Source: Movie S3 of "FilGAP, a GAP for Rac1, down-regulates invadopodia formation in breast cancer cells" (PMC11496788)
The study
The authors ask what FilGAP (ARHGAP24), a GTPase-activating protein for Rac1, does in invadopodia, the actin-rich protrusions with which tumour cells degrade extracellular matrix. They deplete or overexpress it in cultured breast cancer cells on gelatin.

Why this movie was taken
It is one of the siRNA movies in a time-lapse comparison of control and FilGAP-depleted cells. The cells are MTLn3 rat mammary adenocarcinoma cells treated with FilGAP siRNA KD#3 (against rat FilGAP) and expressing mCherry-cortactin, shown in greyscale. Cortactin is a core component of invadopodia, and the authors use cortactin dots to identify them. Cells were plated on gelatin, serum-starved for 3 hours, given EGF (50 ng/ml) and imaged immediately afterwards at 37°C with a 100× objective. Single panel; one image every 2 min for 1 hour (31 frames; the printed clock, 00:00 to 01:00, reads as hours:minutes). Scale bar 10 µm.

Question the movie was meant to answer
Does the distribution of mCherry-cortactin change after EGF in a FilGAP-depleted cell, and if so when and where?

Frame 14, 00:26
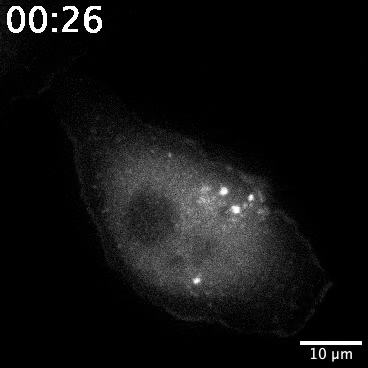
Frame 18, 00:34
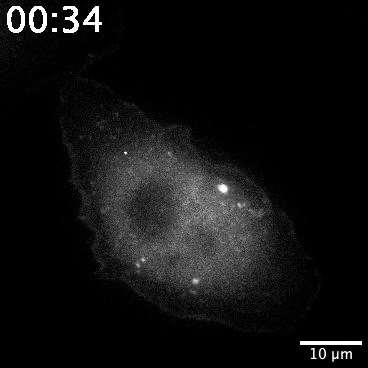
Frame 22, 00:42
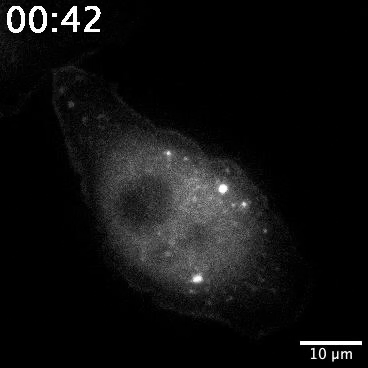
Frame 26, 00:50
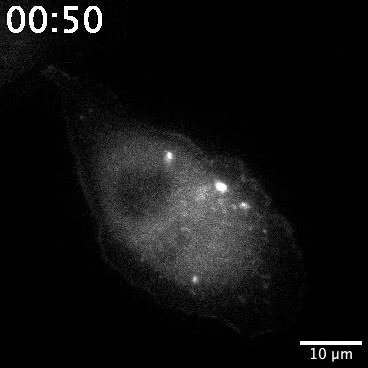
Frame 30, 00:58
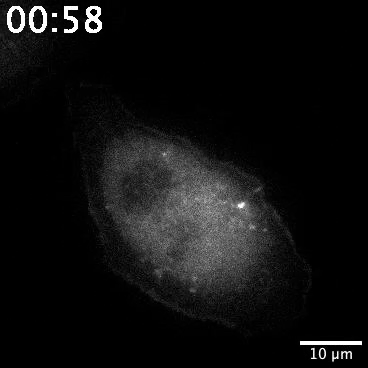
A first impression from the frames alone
One spot re-lights four times, every 8–12 minutes, without moving, and a faint residue marks it between flares. Cortactin flares at 00:20, 00:30, 00:38–00:42 and 00:50–00:52, all within about 0.5 µm. Between flares a faint punctum is often still visible there (for example 00:26, 00:34, 00:36, 00:44–00:48), so the site is probably not dismantled completely but falls to a low state. This resembles an excitable or relaxation-type actin module more than independent nucleation. Four events are too few to claim a period, and the nucleus slides closer to the spot during the same time, which could change local height or focus.

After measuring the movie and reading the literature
Invadopodia-like spot repeatedly flares at one place
In one tumour cell given growth factor, one cortactin spot brightened and faded at least four times at the same place, usually leaving a faint trace, while the nucleus slid about 5 micrometres past it; other spots in this cell and in two of five other filmed cells also flared more than once.

What could not be tested comes first. There is no z-stack, no F-actin, Tks5 or gelatin channel, and one frame every 2 min. Focus, identity and mechanism are therefore open, and the one available test of regularity went against an oscillator.

The cell is an MTLn3 tumour cell depleted of FilGAP, a brake on Rac1, filmed for an hour after EGF. One cortactin spot on the flank keeps coming back. The place is empty at 10-16 min and then brightens at 20, 30, 38-42 and 50-52 min, with contrast of 0.85, 1.57, 2.03 and 1.83. The count is soft: 26 min nearly equals the first flare, and a stricter rule keeps three. Bright-frame centroids stay within 0.36 µm while the nucleus travels about 5 µm and approaches to 6 µm. The spot lies beside the nucleus, fixed relative to the dish.

Averaged over nine trough frames, its contrast is 0.42, above every one of 12,913 control pixels (maximum 0.31); before onset the same test finds nothing. At 22-24 min single-frame residue is marginal. This was tested at one site, and several other recurrent sites fall close to background between flares, so a surviving core is not a general rule.

Focus cuts both ways. At 22 and 46 min the neighbours stay bright while this spot is dim. But at 38 and 50 min it peaks while two neighbours are also high, and at 54-56 min it dims with one of them; correlations reach 0.49. A local height change, or a shared signal, remains possible. Random nucleation fits poorly: eleven bright frames against roughly 0.16 expected.

I favour a fixed site repeatedly reloaded with cortactin, at about 0.6. An excitable or relaxation oscillator is not shown: three intervals of 8-12 min, with matched red noise giving 4-5 peaks in 61% of series and at least this regularity in 11% of those.

Repeated flares occur in 6 of 14 tracks here, 5 of 9 in the GFP-Rac1 cell and 2 of 4 in the R175A cell, but 0 of 2 in each of the mock, GFP and KD#1 cells. The second knockdown being negative, with one cell per condition, rules out any claim about FilGAP or Rac1.

The paper shows this cell only for the first 10 min, before the site exists, and reports only counts of new spots. The nearest published result is minute-scale cycling of invadopodial force; podosome actin also oscillates in place. What remains is a modest live-cortactin example, and a caution that counts of new spots may include old sites firing again.

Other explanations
1. Focus or local height change (about 0.2). For: single plane; levels correlate 0.49 with site C and 0.32 with D; frame-to-frame changes correlate 0.33 (C) and 0.34 (D); at 38 and 50 min A peaks while C and D are also high, and at 54-56 min A and C dim together. Against: B, C and D stay bright in A's 22- and 46-min troughs; D falls to 0.43 at 26 min while A rises; change correlation with B is -0.19; correlation with a cell-wide sharpness proxy is 0.25. The coincident peaks could also be a shared signal. Local height fluctuation is not excluded.
2. Independent nucleation at random positions (about 0.03). Against: 11 supra-threshold frames at A within 1 µm versus about 0.16 expected from 21 detections elsewhere in ~400 µm² (frames are not independent, so a rough bound).
3. Repeated fresh nucleation at a favoured patch of matrix or membrane, with no surviving core (about 0.14). For: marginal residue at 22-24 min, and other recurrent sites that go dark. Against: mean trough residue at A.
4. Actin-coated vesicle docking repeatedly (about 0.03). Against: stays within 0.36 µm. Not excluded without a membrane marker.
Cell-edge distance: correlation -0.57, but the edge threshold was referenced to intensity at the spot, so it is confounded; a link to edge movement is untested.

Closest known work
PMC7065877 (Dalaka 2020; passages read) is nearest. Individual UM-SCC-1 invadopodia show oscillatory vertical force, with bouts of activity of 7.2 ± 4.1 min and a 43 s oscillation; it cites turnover of 5-15 min. Same: minute-scale episodic activity of single invadopodia. Left as new here: live cortactin recurrence at one fixed site with a residual signal, in an EGF-stimulated MTLn3 cell (one site).
PMC5802837 (Cervero 2018; passages read): macrophage podosomes oscillate in F-actin intensity in place. Differs: podosomes, 20 s frames for 10 min.
PMC5388532 (Jeannot 2017; passages read): Tks5-GFP invadopodia live 16.7 min, 65.9 min without p27; summarises Moshfegh 2014 on Trio/Rac1/PAK1-driven disassembly. Lifetimes, not repeated flares.
PMC6814785 (passages): Tks5 invadopodia lifetime ~41 min. PMC10006204 (passages): minutes to hours. No re-lighting in the passages read.
PMC10202956 (podosome oscillation waves; listing only, a check, not opened).

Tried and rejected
Periodicity: not supported (red noise). Whole-cell focus as sole cause: not supported, though some sites share peaks. Residue as a general rule: not supported, other recurrent sites go near background. Rac1 link: not testable with one cell per condition, and KD#1 is negative. Nucleus tracking in checks locked onto wrong minima; replaced by template tracking. Neighbour coordinates in a check were wrong; B-D traces and correlations redone in a check. Cell-edge correlation discarded as confounded. Gaussian fits failed or were distorted by background at 32, 44, 48 and 50-54 min; those widths were not used.

